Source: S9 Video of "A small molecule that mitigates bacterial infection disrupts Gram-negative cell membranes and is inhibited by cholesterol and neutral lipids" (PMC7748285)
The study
The authors study JD1, a small lipophilic compound found in a screen for chemicals that lower the load of Salmonella Typhimurium inside macrophages. They test how it acts on bacteria and whether it affects mammalian cells.

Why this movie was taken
It is one of a series of JD1 doses (0.25 to 64 µM) on RAW 264.7 mouse macrophage-like cells, loaded with dye and then given JD1; no infection is described for this experiment. This dose is 1 µM. Red is Nile red, a lipophilic dye that stains cell membranes and lipids; a low level stays in the medium. The grey image appears to be transmitted light (not stated). The fluorescence is described as maximum projections of five confocal images over 15 µm depth. Single panel, one frame per hour, printed clock 0 to 16 hours. The label reads "D13 1 uM"; the meaning of D13 is not explained. Scale bar 20 µm.

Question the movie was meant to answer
Do the cells' shape, number, condition or Nile red staining change over time at this dose, and if so when and how?

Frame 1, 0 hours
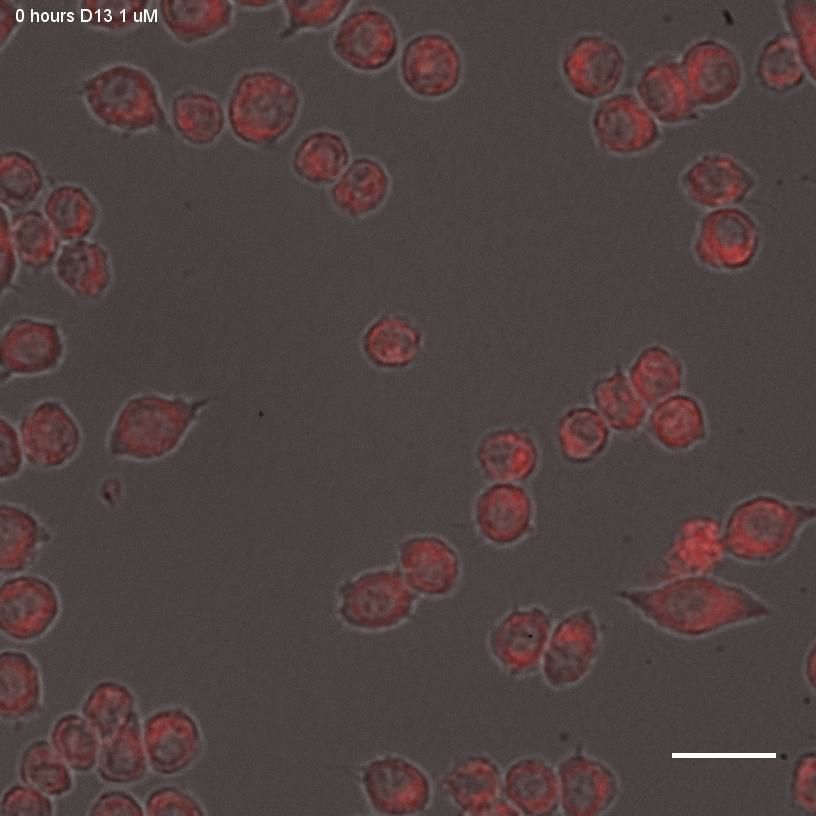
RAW 264.7 cells are a mouse macrophage-like line that adheres, crawls, engulfs particles and divides, in other cultures roughly twice a day or a little less. Nile red partitions into their lipid, so it marks the plasma membrane, the ER and other internal membranes, and any neutral lipid droplets. JD1 is itself lipophilic and selected for its effect on bacteria inside macrophages, so the test is whether 1 µM, near the low end of the series, also harms host membranes. Damage might appear as swelling, blebbing, lost outlines, altered staining or stalled growth; healthy cells should spread, move and multiply.

At the start the population looks largely intact. About fifty cells, most 10–12 µm across, sit singly or in small clusters with sharp, smooth edges and plenty of free surface around them. Most are still round, while a few are spindle-shaped or extend short pointed processes, so some are already gripping the substrate and polarising. Nile red fills the cytoplasm in a mottled pattern and is weaker over a central or off-centre area, probably the nucleus, as expected for an intact endomembrane system. One lumpy, brightly stained body beside two spread cells lacks a clean outline and is probably a dying cell; at hour 0 it is unlikely to reflect JD1.

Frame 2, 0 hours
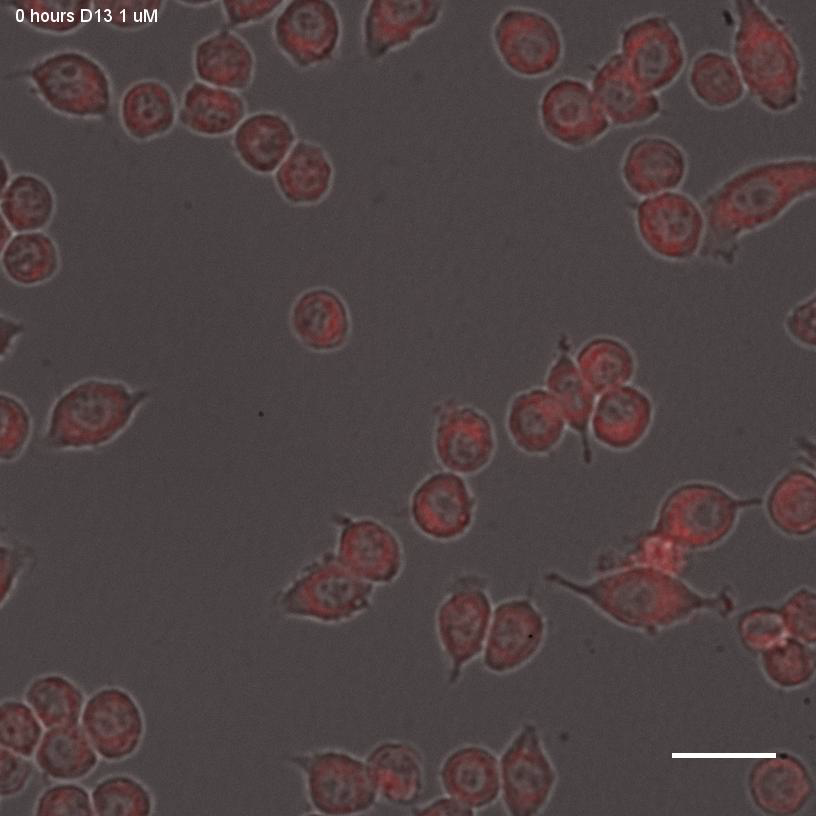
The macrophages are consolidating their grip and polarising, with no sign of early membrane injury at 1 µM. The clock still reads 0 hours, but frames are hourly, so about an hour has passed. That is long enough for JD1 to act: at 64 µM many cells have already swollen and blebbed by the matching frame. The spindle cell beside the dying body now has longer processes at both ends, one with a ragged tip, and a cell in the nearby cluster of four has gone from rounded to bipolar. Such extension probably reflects actin-driven protrusion and new adhesions. The common displacement is a field shift, not migration.

Among the cells at upper left, two smaller cells occupy the place of one large round cell, probably daughters of a division, though a neighbour moving in is possible.

Nile red has dimmed by roughly 30% in nearly every cell while staying cytoplasmic around weaker, probably nuclear, areas. Dimming of about 20–25% occurs over the same step at 0.25, 0.5 and 4 µM, so it is probably dye redistributing after loading and washing rather than lipid loss caused by JD1. The dying body has faded in step with its neighbours, so its dimming is no evidence that they are clearing it; engulfment is not resolved.

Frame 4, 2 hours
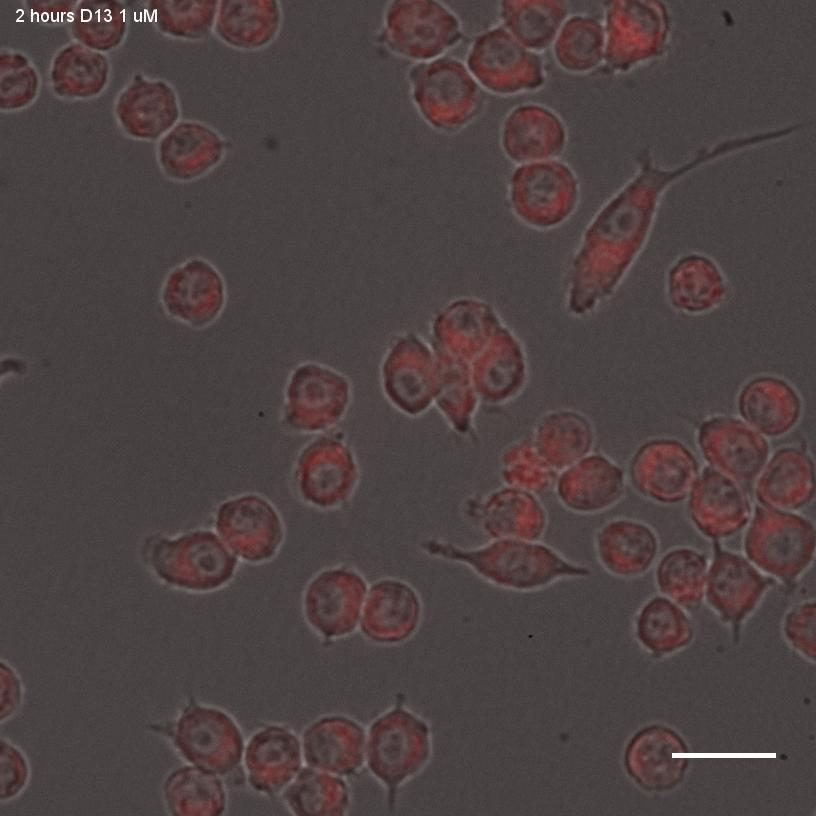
The macrophages are dividing at 1 µM. Both cells flanking the dying body now have a pair of cells in their place. The spindle cell withdrew its processes and became a compact, two-lobed form, probably in cytokinesis. One apparent daughter has already respread into a two-ended spindle, while the other is still round with small surface protrusions. The larger upper cell was replaced by two smaller, smooth cells, most likely also daughters. Completing division and readhering takes working spindles, actomyosin and new membrane, which argues against early host toxicity.

The large elongated cell has moved relative to its neighbours, its blunt end advancing roughly 15 µm while a long thin process, probably a trailing tail, stretches behind. Nile red stays cytoplasmic, without consistent brightening or loss of outlines.

The dying body persists as a grape-like cluster of blebs, typical of apoptotic fragmentation, so my earlier suggestion that its neighbours were clearing it looks weaker. Field drift prevents a simple cell count.

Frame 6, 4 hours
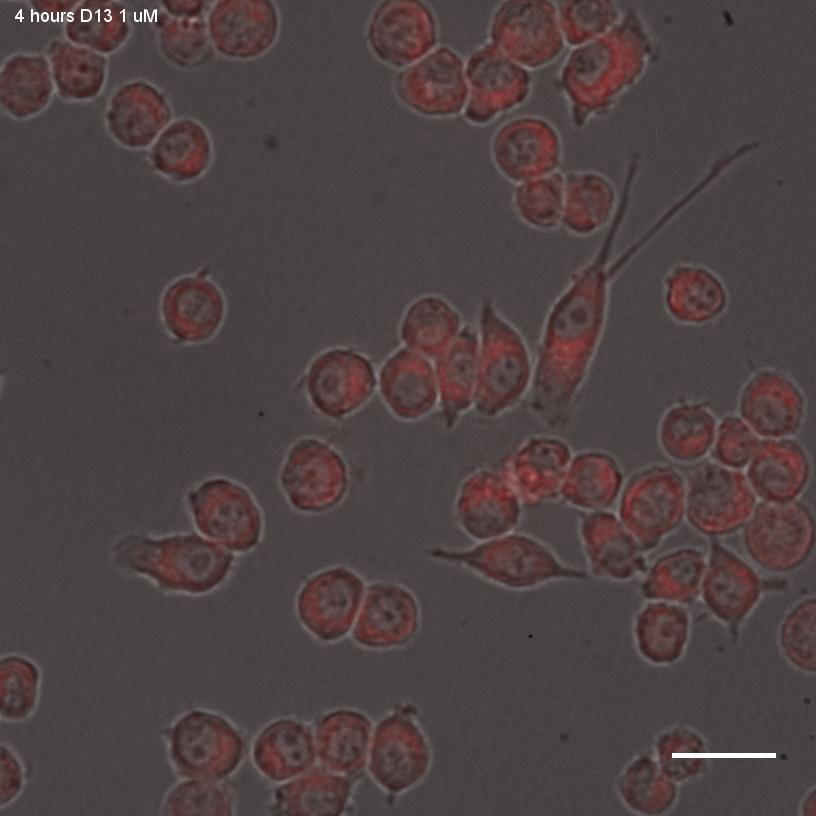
The macrophages keep dividing at 1 µM. The lower cell of the upper pair, the isolated cell by the scale bar and one cell in the right-hand cluster have each been replaced by two smaller cells, probably daughters. Such divisions soon after dosing show that cells already committed to mitosis can finish it, though not yet that the whole cycle runs normally.

The large elongated cell is migrating: its front has advanced about 20 µm and flattened into a thin, weakly stained sheet, probably an actin-rich lamella with few internal membranes. A short rear stub has been drawn into a second long tail, its tip nearly stationary, so adhesion there is probably outlasting the body's advance.

The dying body has lost its separate grape-like outline and now overlaps a ragged, brightly stained neighbour, so clearance by phagocytosis is again plausible after my earlier doubt, but uptake is unresolved. Elsewhere outlines and cytoplasmic Nile red remain intact, with no general swelling or blebbing.

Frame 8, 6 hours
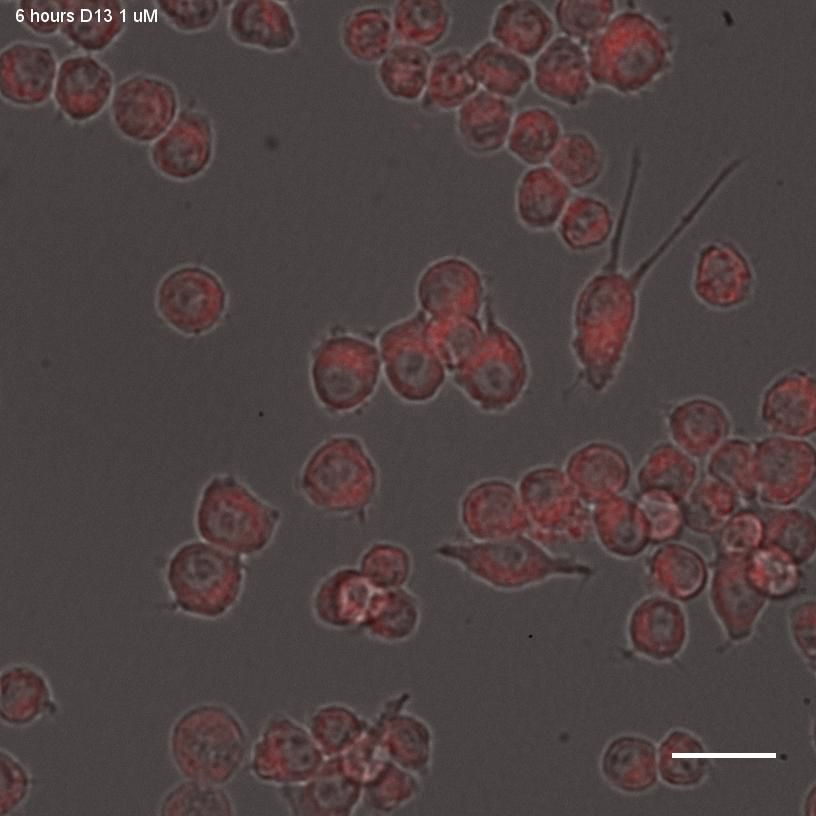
The macrophages are dividing in several clusters at once. In the lower-middle pair one partner first became a large, smooth sphere, typical of mitotic rounding; about four smaller cells now occupy the site, so both partners probably divided. Large round cells in the right-hand and bottom groups have likewise given way to smaller ones. With this many divisions, 1 µM JD1 is not blocking mitosis, though full cycle length remains untested. Several small, bright-rimmed cells overlap their neighbours; they are probably new daughters not yet reattached, but loosening or dying cells could look similar.

The large elongated cell lost its broad lamella, rounded toward its anchored tails with short spikes left at its front, then extended a narrower front again. This reversible collapse suggests a shift between actomyosin contraction and protrusion rather than injury. The left-hand polarised cell also withdrew its sheet.

The dying body again appears as separate Nile red-stained granules between neighbours, so clearance is at best incomplete. Elsewhere Nile red stays cytoplasmic.

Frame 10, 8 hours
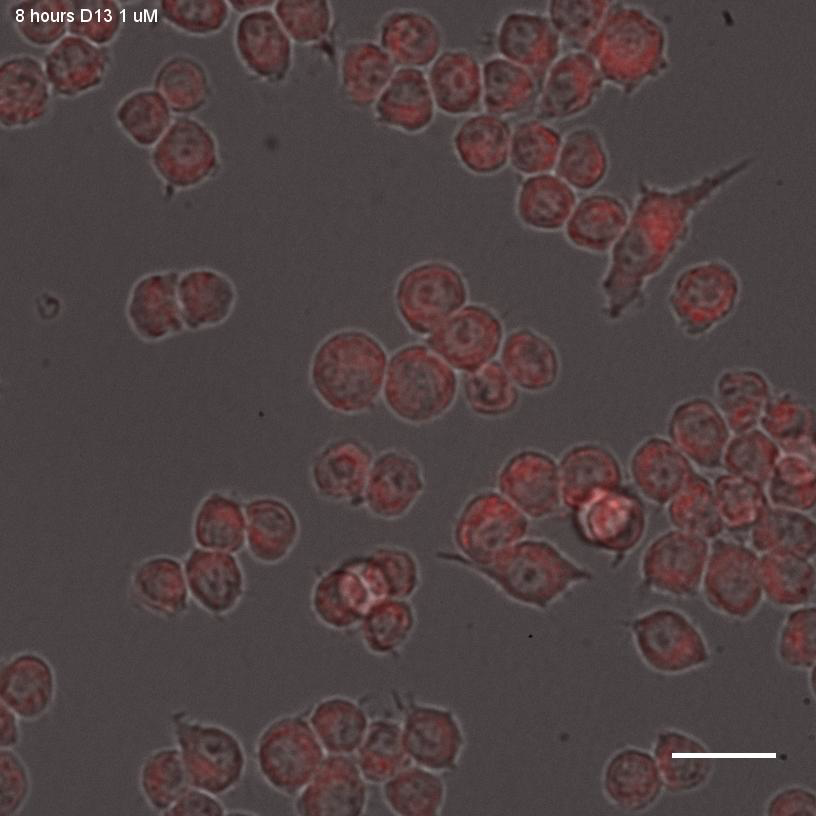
The macrophages are still dividing well into the exposure to 1 µM JD1, now at sites where single cells had persisted since the last note. In the left-hand pair, the lower partner divided first while the upper one rounded into a large smooth sphere, then split too, leaving four cells. The isolated cell above them has become two daughters pressed together, and the right-hand cell of the central cluster has also been replaced by two smaller ones. Two other cells in the central cluster are now enlarged and smooth, probably entering mitosis.

Some bright-rimmed cells have settled among their neighbours, which favours reattaching daughters over dying cells. Others still perch on attached cells in the right-hand group and over the lower-middle four, so their fate is open.

The elongated cell lost one tail and drew its body roughly 20 µm back toward the anchored tip of the other, while its opposite end flattened. Contraction against that adhesion is probably reversing its direction.

The dying body's granules are no longer visible; phagocytosis is likely, though detachment is possible. Nile red shows no general change.

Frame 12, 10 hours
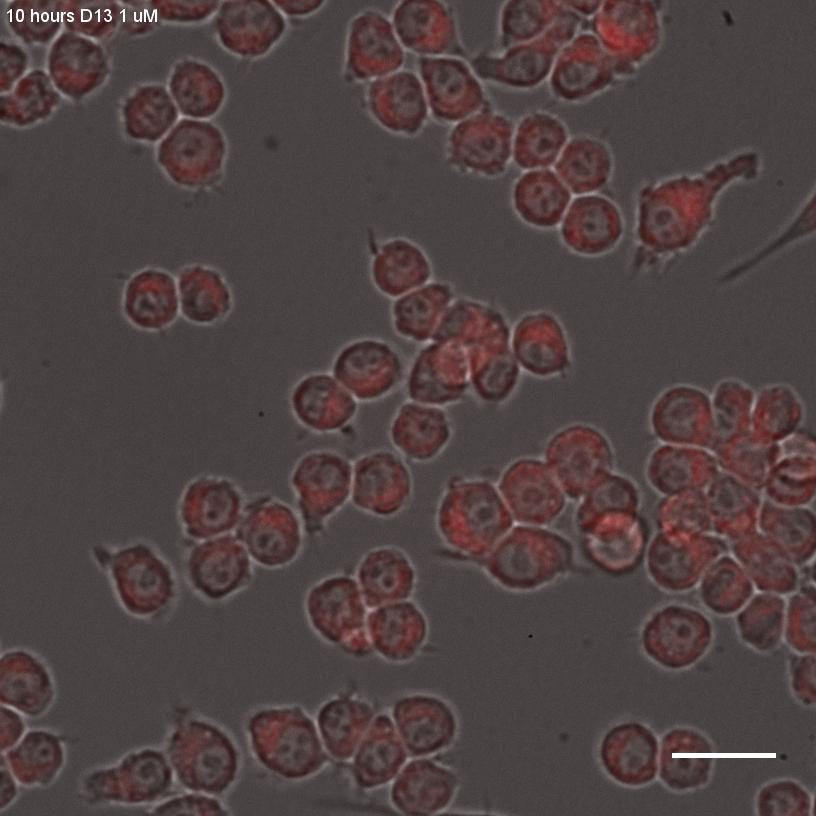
The macrophages complete a local burst of division, so 1 µM JD1 still permits cytokinesis by the 10-hour clock reading. In the central cluster, both swollen, smooth cells I suspected were entering mitosis have been replaced by pairs, as has the large upper cell, taking about six cells to nine. The daughters show small processes and clear, probably nuclear, areas with dark spots inside, consistent with return to interphase.

Motility also continues. The round cell beside the elongated one probably became a spindle and crawled away, as only a long tail now remains in view. The elongated cell withdrew its flattened end, leaving spiky remnants, and shifted toward its anchored process, supporting the suspected reversal.

The bright-rimmed cell perched in the right-hand group has still not settled, which weakens my reattaching-daughter reading for it; poor adhesion or early death is possible. In the lower-middle group, only a small bright body remains among three cells, its fate unresolved. Nile red shows no population-wide change.

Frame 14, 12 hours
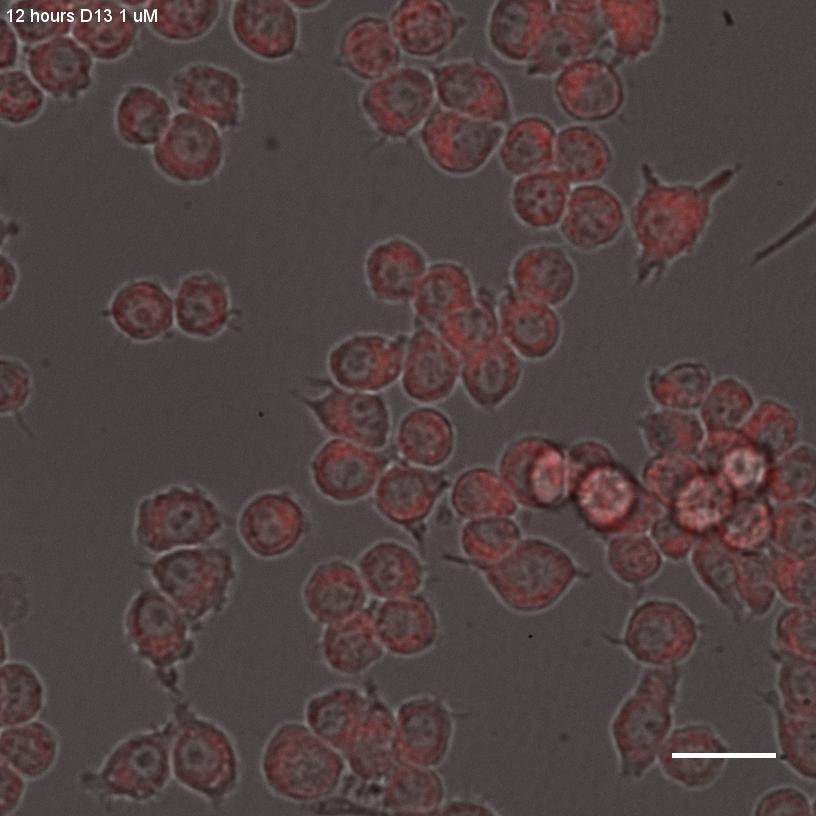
The macrophages are growing more crowded, and some now sit on top of others. In the right-hand group several bright-rimmed, granular spheres overlie attached cells, most appearing late in the interval. They may be daughters or mitotic cells displaced upward by crowding, but poor adhesion or early death remains possible. Their stronger Nile red cannot be read as lipid gain, because projection adds the signal of stacked cells.

Resettling is supported elsewhere. The overlapping cell in the central cluster moved beside its right-hand neighbour, where two cells now lie flat, with no clear change in cluster number. The lower-middle group again shows four intact cells, so the bright body I flagged was probably part of an overlapping cell. To the left of the pile, one large cell has been replaced by two smaller ones, probably a further division.

The elongated cell broadened and sprouted another process without net movement, so its suspected reversal has stalled. Elsewhere outlines stay intact, with no general toxicity evident at 1 µM.

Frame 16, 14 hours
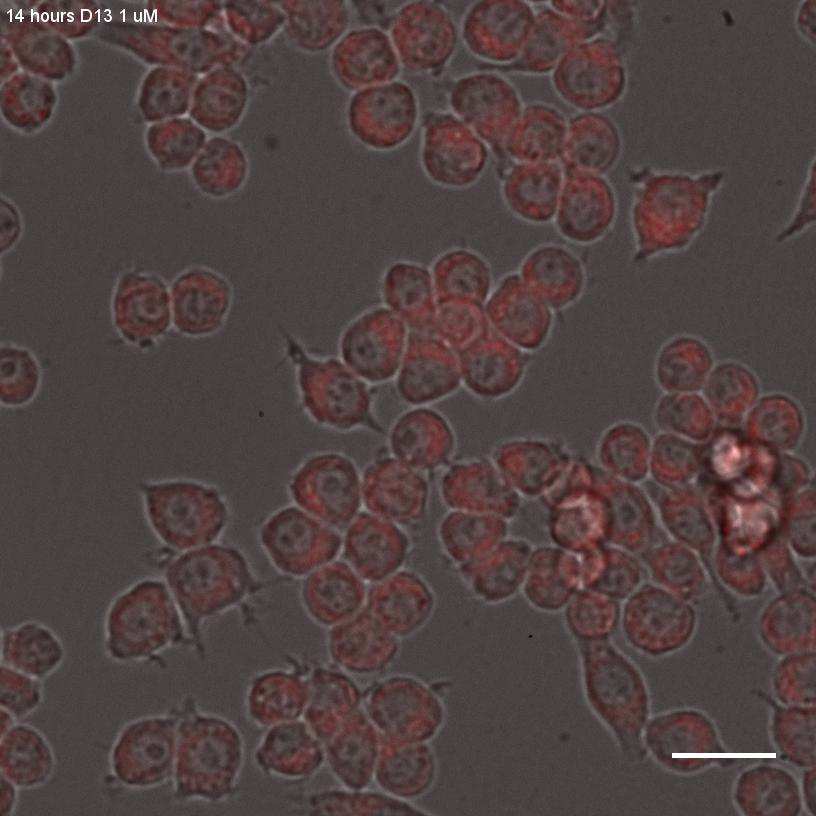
The macrophages are still dividing at the 14-hour clock reading. In the upper-left trio, the largest cell has been replaced by two small, smooth ones. The large cell with processes left of the pile and the largest cell in the bottom group have also given way to apparent pairs. The central cluster gained none but packed tighter, so division stays local and unsynchronised.

The pile is sorting itself out unevenly. On its left, a cell spread a thin ruffled sheet where the perched spheres had been, probably one of them resettling, though two bright bodies still overlie neighbours. On its right, the spheres have drawn into a dark-edged, irregular clump. Overlying cells persisting there since about 10 hours makes brief mitotic rounding an incomplete explanation; crowding, weak adhesion or local death remain possible.

The elongated cell pulled its processes into short corners without migrating, while the lone lower-left cell crawled to join the nearby column. Nile red shows no general change, so widespread membrane injury remains unsupported.

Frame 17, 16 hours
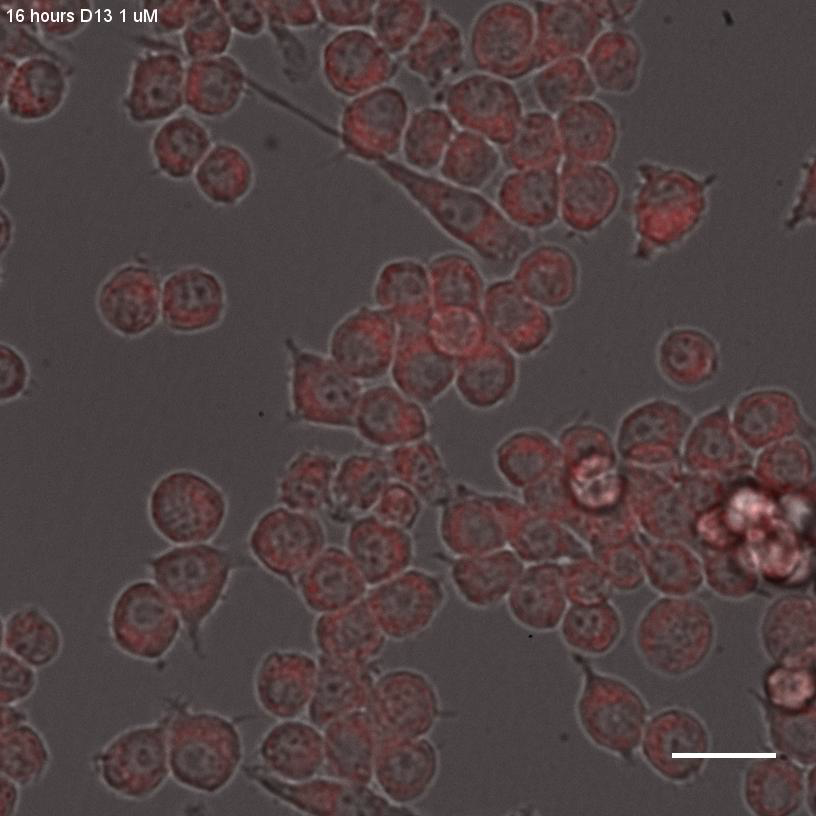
The macrophages are still dividing, and some are still migrating, at the 16-hour reading, about an hour after the last note. In the group left of the pile, the two upper cells have been replaced by about four smaller ones, and a cell in the upper cluster has given way to a small pair. Two other cells are now large, smooth spheres: one withdrew its processes and the other lost its distinct nuclear area, so both are probably entering mitosis.

An elongated cell now lies between the upper and central clusters, trailing a long, thin tail that points back to where the spindle cell lay at the upper-left edge. It is probably that cell, which would mean it crawled roughly 60 µm in about an hour, fast enough to leave its rear adhesion drawn out behind it.

The overlying clump on the right has gained bright, granular spheres, and another has appeared below it. Cells on top could be displaced by crowding, weakly attached or dying; persistence alone does not decide, because the lower-middle group flattened after hours of overlap. Similar piles form at 0.25 and 0.5 µM, so they do not point to JD1. The left side of the pile keeps a two-lobed body. Elsewhere, intact outlines and cytoplasmic Nile red show no general toxicity at 1 µM, though without an untreated control a modest effect cannot be excluded.

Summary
RAW 264.7 macrophages grip the surface, probably through actin-driven protrusions, crawl, and round up to divide. Nile red reports their membranes and lipid. At 1 µM JD1 the population kept doing all of this. Pairs replaced single cells in every interval from 2 to 16 hours, unsynchronised across the field. The clearest sequence is in the central cluster, where two smooth spheres about 14 µm across at 8 hours had become pairs by 10 hours. From 2 to 16 hours the visible cells roughly doubled, from about 50 to about 100, and the area they covered rose from about 30% to 53%, although cells also crossed the field edges. Frames are hourly while the printed clock moves in two-hour steps, so these times are good to about an hour.

Cells extended and withdrew processes throughout, and one spindle cell probably crawled about 60 µm in the last hour. Free space filled and clusters merged. From about 6 hours, bright-rimmed cells began to lie over attached neighbours. Some flattened again, as in the lower-middle group by 12 hours, but in the crowded right-hand group they accumulated and by 16 hours formed an irregular clump. Elsewhere outlines stayed sharp and Nile red stayed cytoplasmic, weaker over probable nuclei.

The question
The movie answers this largely. Cell number rose clearly (compare 2, 8, 12 and 16 hours). Shape changed reversibly, through spreading, polarising and mitotic rounding, and most cells looked intact throughout. Nile red fell by roughly 30% between the first two frames, then stayed nearly level to 16 hours. Falls of about 20–25% occur at 0.25, 0.5 and 4 µM, so the drop is probably dye redistribution rather than a JD1 effect. Brightness over the clump is confounded by projection of stacked cells. One blebbed body was present from the start; its last granules disappeared at about 8 to 9 hours.

Other doses give scale. At 64 µM many cells swelled and blebbed within the first hour, then shrank and stopped moving and multiplying. At 4 µM cells still multiplied, but Nile red gathered into bright spots in many of them; neither change appears at 1 µM. Piles of overlying cells form at 0.25 and 0.5 µM too, so the clump is not evidence of toxicity. No gross toxicity is therefore seen at 1 µM. Without an uninfected vehicle movie or a viability dye, slower growth, modest death or small lipid changes cannot be excluded.

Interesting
1. Overlying cells accumulated where cells were densest, and did so at lower doses as well. Crowding may push out mitotic or weakly attached cells, or death may cluster there. The accumulation is clear, the cause uncertain. Test with annexin V and propidium iodide, full z-stacks, and different seeding densities with and without JD1.

2. The large elongated cell remained for 14 hours without visibly dividing while its neighbours multiplied, repeatedly remodelling around long-lived attachment points and finally shortening. It may be a more differentiated, polyploid or arrested cell. Its persistence is fairly certain, the explanation a guess. Test with a cell-cycle reporter, DNA content and adhesion markers.

3. Neighbouring cells sometimes divided close together: the left-hand pair between 6 and 8 hours, and the adjacent central spheres between 8 and 10. They may be sisters with inherited cycle timing, or this may be chance. Confidence is low, because ancestry was not followed and few pairs were seen from birth to the next division. Test with nuclear-labelled lineage tracking at minute intervals, comparing sisters with unrelated neighbours.

